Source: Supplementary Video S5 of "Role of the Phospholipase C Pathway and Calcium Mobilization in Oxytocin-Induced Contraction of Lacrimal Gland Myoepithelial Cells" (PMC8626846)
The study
The authors isolate myoepithelial cells from the lacrimal (tear) glands of αSMA-GFP mice, grow them in culture, and test how they respond to the hormone oxytocin and whether phospholipase C/calcium signalling is involved.

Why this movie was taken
It is a short time-lapse of a cultured mouse lacrimal gland myoepithelial cell treated with 10⁻⁷ M oxytocin, covering 5 min of stimulation; other movies in the paper run for 20 min. Cells at passage 2 or 3 were plated very sparsely in 24-well plates so that individual borders could be seen, and filmed with a digital camera on an inverted light microscope. The image is a single greyscale transmitted-light view; no fluorescence is shown, so grey levels do not report GFP or calcium. The white arrow was added by the authors and points to one edge of the cell. There is no printed clock or scale bar; the frame interval is not given.

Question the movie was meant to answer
Does the shape or outline of the cell, including the edge at the arrow, change during the first minutes of oxytocin treatment, and if so how?

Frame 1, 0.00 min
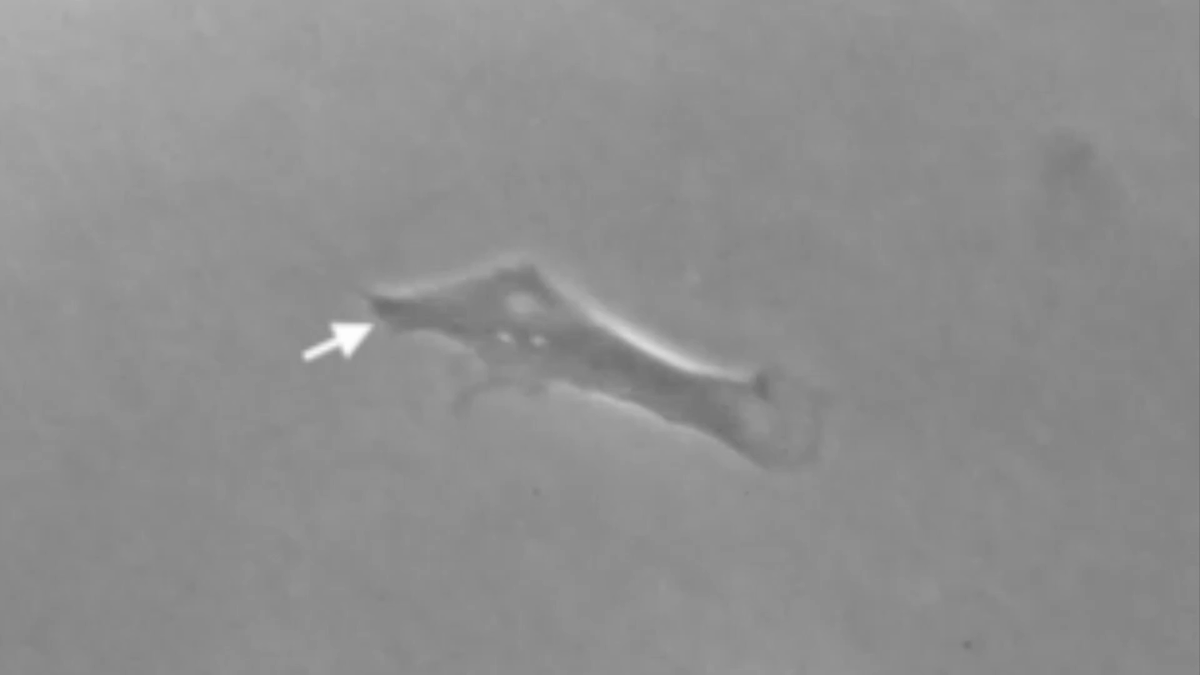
This is a single myoepithelial cell from the mouse lacrimal gland, a contractile epithelial cell that in the gland wraps its processes around the secretory acini and squeezes them to help expel tears. It is built for this with smooth-muscle actin and myosin II, anchored to the matrix through adhesions. Mouse lacrimal myoepithelial cells carry the oxytocin receptor, and the gland's acini shrink under the hormone (PMC6028591). In rat gastric muscle, inhibitors place phospholipase C and IP3-released calcium upstream of oxytocin's contraction (PMC9820280); calcium-calmodulin then typically activates myosin light-chain kinase. The experiment asks whether oxytocin makes this cell shorten or retract. With no acinus to squeeze, any force must pull on its attachments to the dish.

At the start the cell is spread and elongated, with no neighbour touching it, so its outline can be read as its own behaviour. At the arrow it ends in a blunt edge with a fine upper point and a lower corner, probably both adhesion sites, while the opposite end fans into a thin, faint lamella. A fine process also leaves one flank. The long edge bows inward between two pointed corners, as expected if cortical tension is held by anchored ends, so some resting tension is likely already present. One frame cannot show contraction, and whether oxytocin has already reached the cell is not stated; this outline is the baseline.

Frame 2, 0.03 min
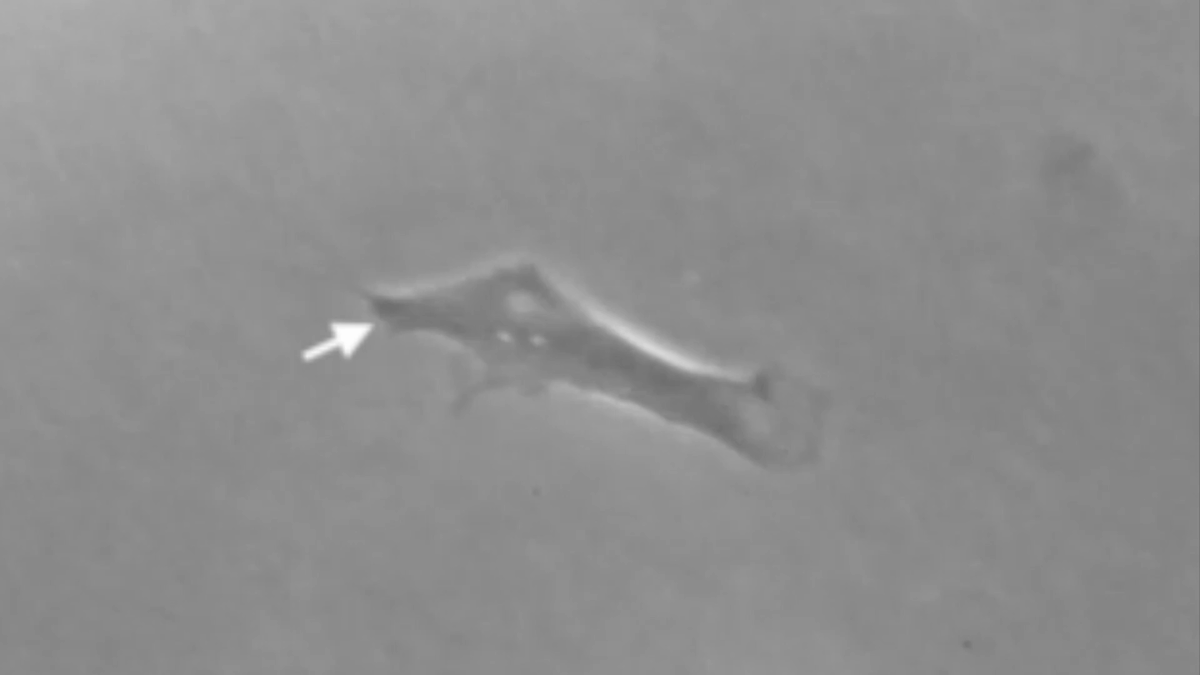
The cell is holding its shape: no contraction or retraction is visible yet. Its blunt end at the arrow keeps its position and outline, the concave long edge keeps its curve, and the distance between the two ends is unchanged, so the attachments at both ends are probably still balancing the cell's resting tension. The fine flank process and the thin lamella at the opposite end differ only faintly, no more than compression or focus could produce, so I would not call this ruffling or withdrawal.

A still outline does not rule out early signalling. In other oxytocin-responsive cells, calcium release can precede shape change, and myosin can raise tension against firm adhesions without shortening the cell; neither is visible here. The labels spread the stated five minutes over the recording, so this frame is probably only about two seconds after the first, too soon to expect a change of shape.

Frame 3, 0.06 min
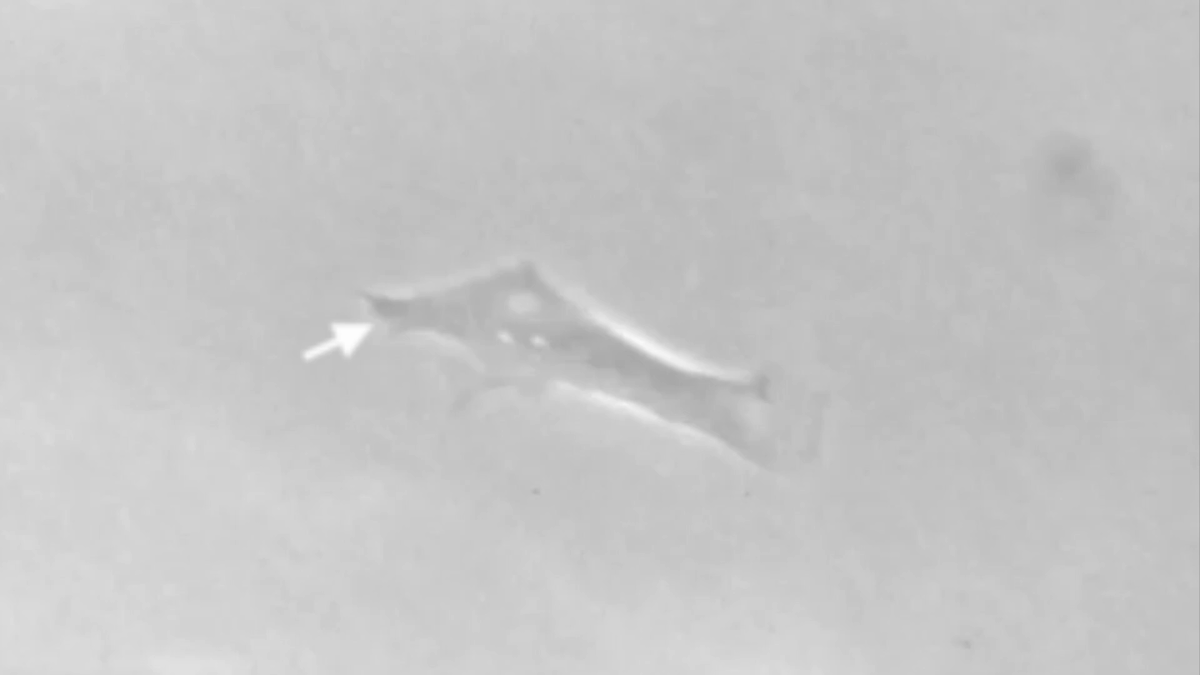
The cell is still holding its spread, elongated shape, with no measurable shortening. Its tip at the arrow remains anchored at the same place, the two corners of the concave long edge have not drawn together, and that edge has not bowed further inward. Any added actomyosin pull is therefore still too small to shift these attachments, or has not begun.

The lamella at the far end and the fine flank process look paler, but the whole field brightened at once, which washes out the thinnest parts of the cell. The lamella's outer margin and the end of the process can still be made out where they were, so I would not read this as thinning or withdrawal. The brightening could come from the lamp, the camera exposure or a disturbed fluid surface in the well; it says nothing about calcium or about when oxytocin reached the cell.

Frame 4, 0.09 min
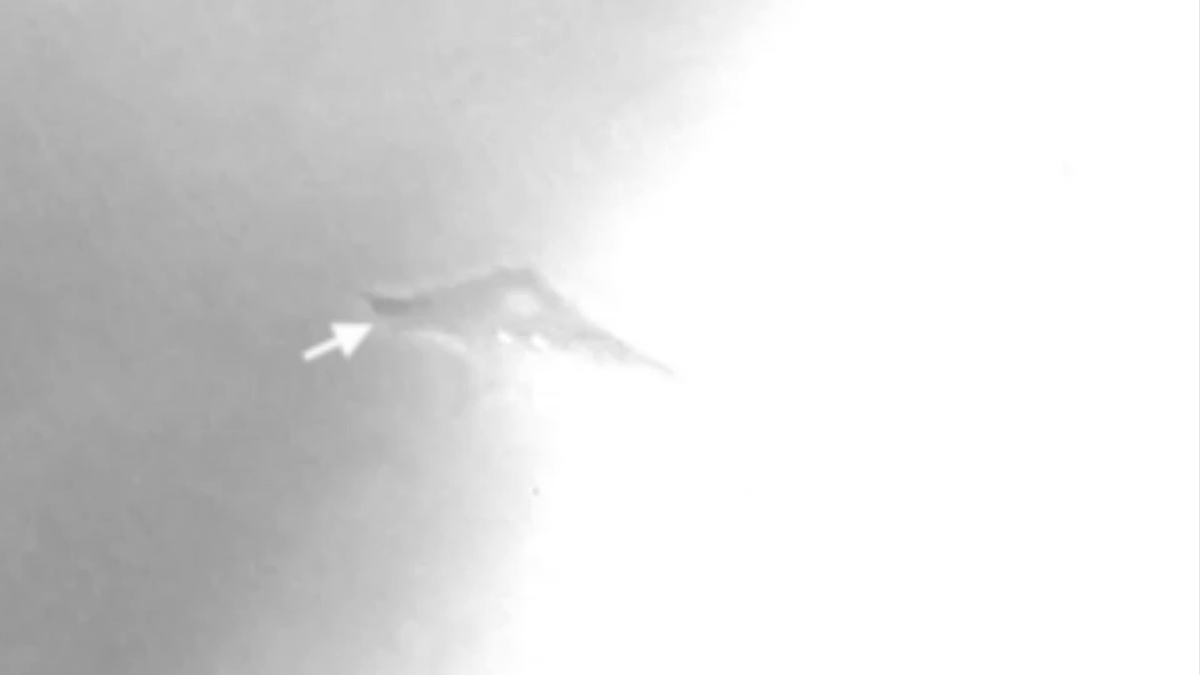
The half of the cell that can still be followed has not contracted. Its tip at the arrow is still anchored in place, the upper corner has not moved toward it, and the rounded body between them, probably the nucleus, and the small refractile granules beside it keep their positions. If actomyosin had strongly shortened the whole cell, these landmarks would probably have shifted relative to one another.

The far half seems to shrink to a thin spike, but glare has saturated that side of the field, so the lamella and its corner are hidden and cannot be scored as retracted.

Because one side brightened while the other darkened, a simple change in lamp or exposure now seems less likely than a disturbed fluid surface in the well. That could be the oxytocin being added, which would make the earlier frames an unstimulated baseline, but this is a guess: no pipette or hormone is visible.

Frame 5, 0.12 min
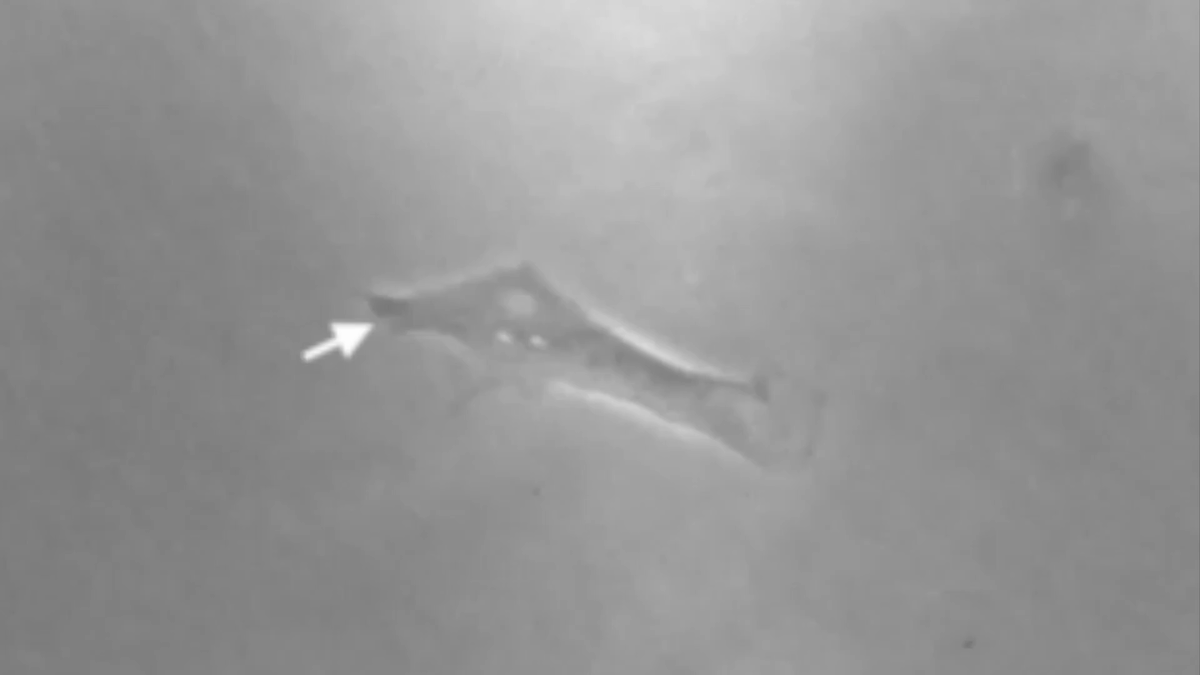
The cell is still spread and anchored at both ends, so no large contraction took place while its far half was hidden. With the glare gone, the concave long edge can again be followed to its distal corner, and the thin lamella still fans out beyond it. The spike-like outline of the last frame was therefore lost contrast, not retraction. The nucleus-like body and the granules beside it have not moved, which also argues against whole-cell shortening.

The tip at the arrow looks slightly blunter, as if its finest point had drawn in, but the difference is small and the lighting changed greatly, so I would not yet call it retraction. If it continues, it could mean that actomyosin tension is starting to peel back a weak adhesion there.

The return of even light fits a fluid surface settling after a disturbance. If that was the oxytocin addition, which remains a guess, this outline is the best reference for early stimulation.

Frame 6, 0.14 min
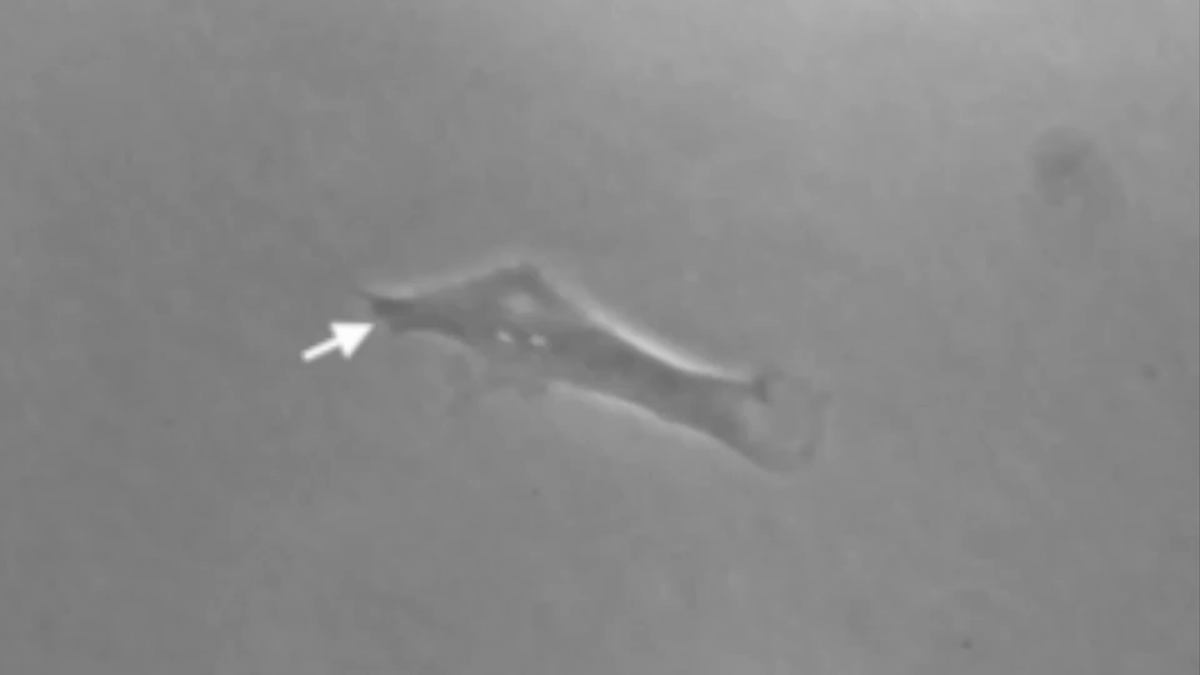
The cell is still spread and under no visible added shortening. Its fine point at the arrow can be seen again, reaching as far as it did at the start, so the slight blunting I noted last time was probably lost contrast rather than an adhesion starting to peel. Both corners of the concave edge, the nucleus-like body and the granules keep their spacing, and the far lamella shows a smooth, rounded margin where it was before. That thin sheet is therefore still attached, with no sign of being drawn in.

The cell body looks darker and more uniform, but the background changed too, so I would not read this as the cell thickening as it contracts.

If oxytocin has already arrived, myosin activation may still be building, or the adhesions may be holding against a rise in tension. The outline alone cannot separate these from a cell that has not yet responded.

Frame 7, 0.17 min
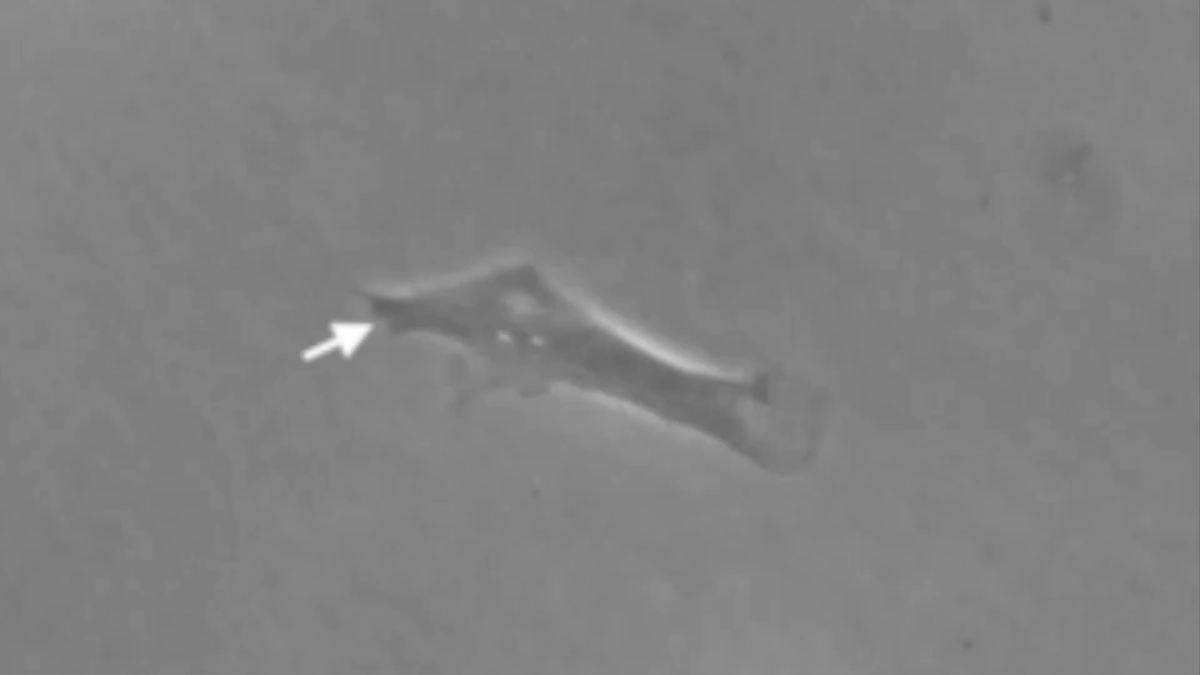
The cell still carries its load without shortening. Its tip at the arrow, both corners of the concave edge, the nucleus-like body and the granules all keep their positions, and the curve of that edge has not deepened. The adhesions at the two ends therefore still hold against whatever tension the cell is generating.

The far lamella now has a straighter, more angular margin than the rounded one I described last time, but it reaches just as far from the distal corner. Because the lighting evened out over the same interval, I would put this down to contrast in a very thin sheet rather than to remodelling, and the earlier rounding should not be taken as its true shape. The flank process also shows more clearly without having lengthened.

With the optics steadier, this outline is a better reference for any later retraction. It does not show whether the oxytocin receptor has begun to signal.

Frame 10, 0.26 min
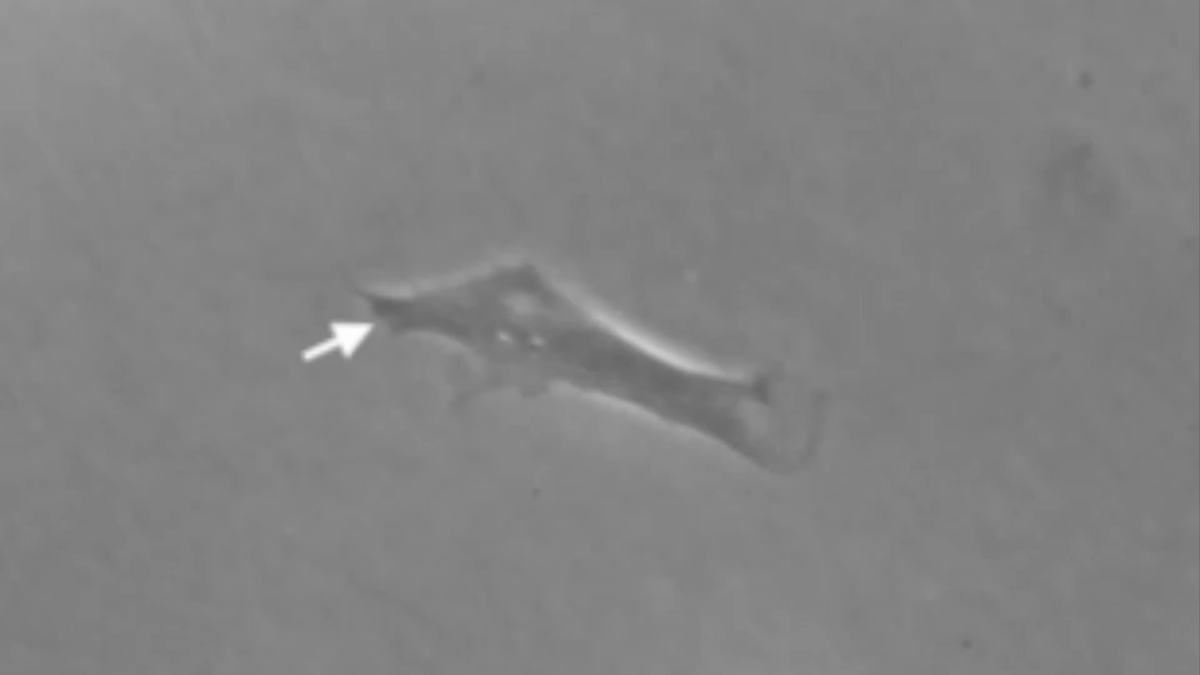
The cell is still holding its length, with no contraction or retraction over this interval. The tip at the arrow stays as sharp and as far out as before, the nucleus-like body and granules stay put, and the concave edge keeps its curve between the same two corners. The end adhesions are therefore still bearing the cell's tension without slipping.

The far lamella has become fainter and its margin looks rounder again, but its outer limit has not moved toward the cell body. This supports reading its changing shape as poor contrast in a very thin sheet, not as ruffling or withdrawal.

A small speck drifts steadily past while the cell stays fixed, so the medium is probably still flowing. That fits a recently disturbed well, and such flow would help carry any added oxytocin to the cell, but it does not show that hormone was added. A response still too weak to move the adhesions cannot be told apart from no response.

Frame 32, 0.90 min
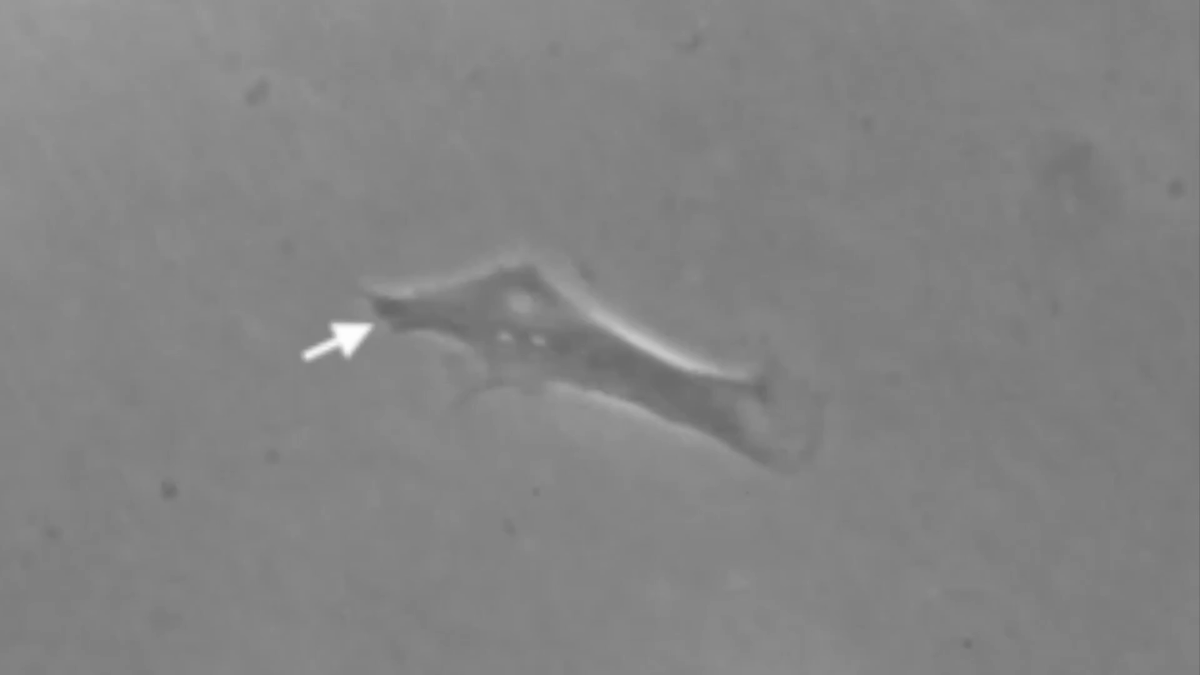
The cell is still carrying its tension without shortening overall. Both corners of the concave edge, the nucleus-like body, the granules and the root of the flank process stay in place, so actomyosin has neither pulled the two ends together nor bunched the cytoplasm.

Only the finest point of the tip at the arrow looks slightly shorter and blunter in the latest view. A weak adhesion there could be starting to yield, since a narrow tip concentrates the cell's pull on a small area. But the change is barely above the frame-to-frame variation, and similar blunting earlier proved to be lost contrast, so it needs to persist before I would call it retraction. The far lamella is fainter, yet traces of its margin remain as far out as before.

More particles drift past the fixed cell, showing that the medium is still moving. Such flow would help mix any hormone but does not date its arrival, and a weak or delayed oxytocin response remains possible.

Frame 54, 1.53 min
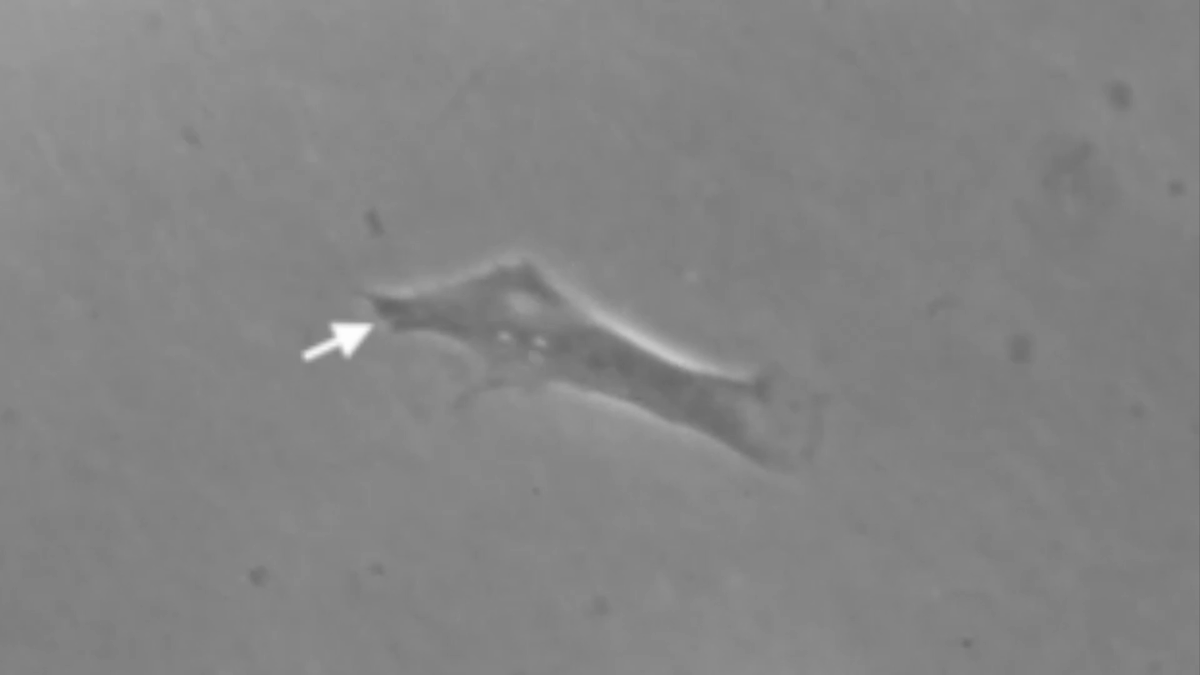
The cell is beginning to yield at the arrow, although it is not shortening as a whole. The blunt end now stands slightly further in than at 0.90 min, by under 1% of the cell's length from the early outline, so the faint blunting I noted then has persisted and crept on rather than flickering back. The upper and distal corners and the nucleus-like body keep their places. A weak adhesion at this edge may be starting to give way under actomyosin pull, with the other attachments still holding, but ordinary edge turnover could do the same and the change is close to the limit of what can be measured.

The far lamella can be seen again with a more angular margin, reaching about as far as before; its repeated fading was therefore not withdrawal. Of the paired granules, the one farther from the arrow has shifted slightly away from it, and an extra bright spot has appeared beside it, perhaps a vesicle or a particle passing over the cell.

Particles drift past more slowly by the end, which fits medium settling after a disturbance. The early retreat would suit an oxytocin response, but nothing here shows that the hormone caused it.

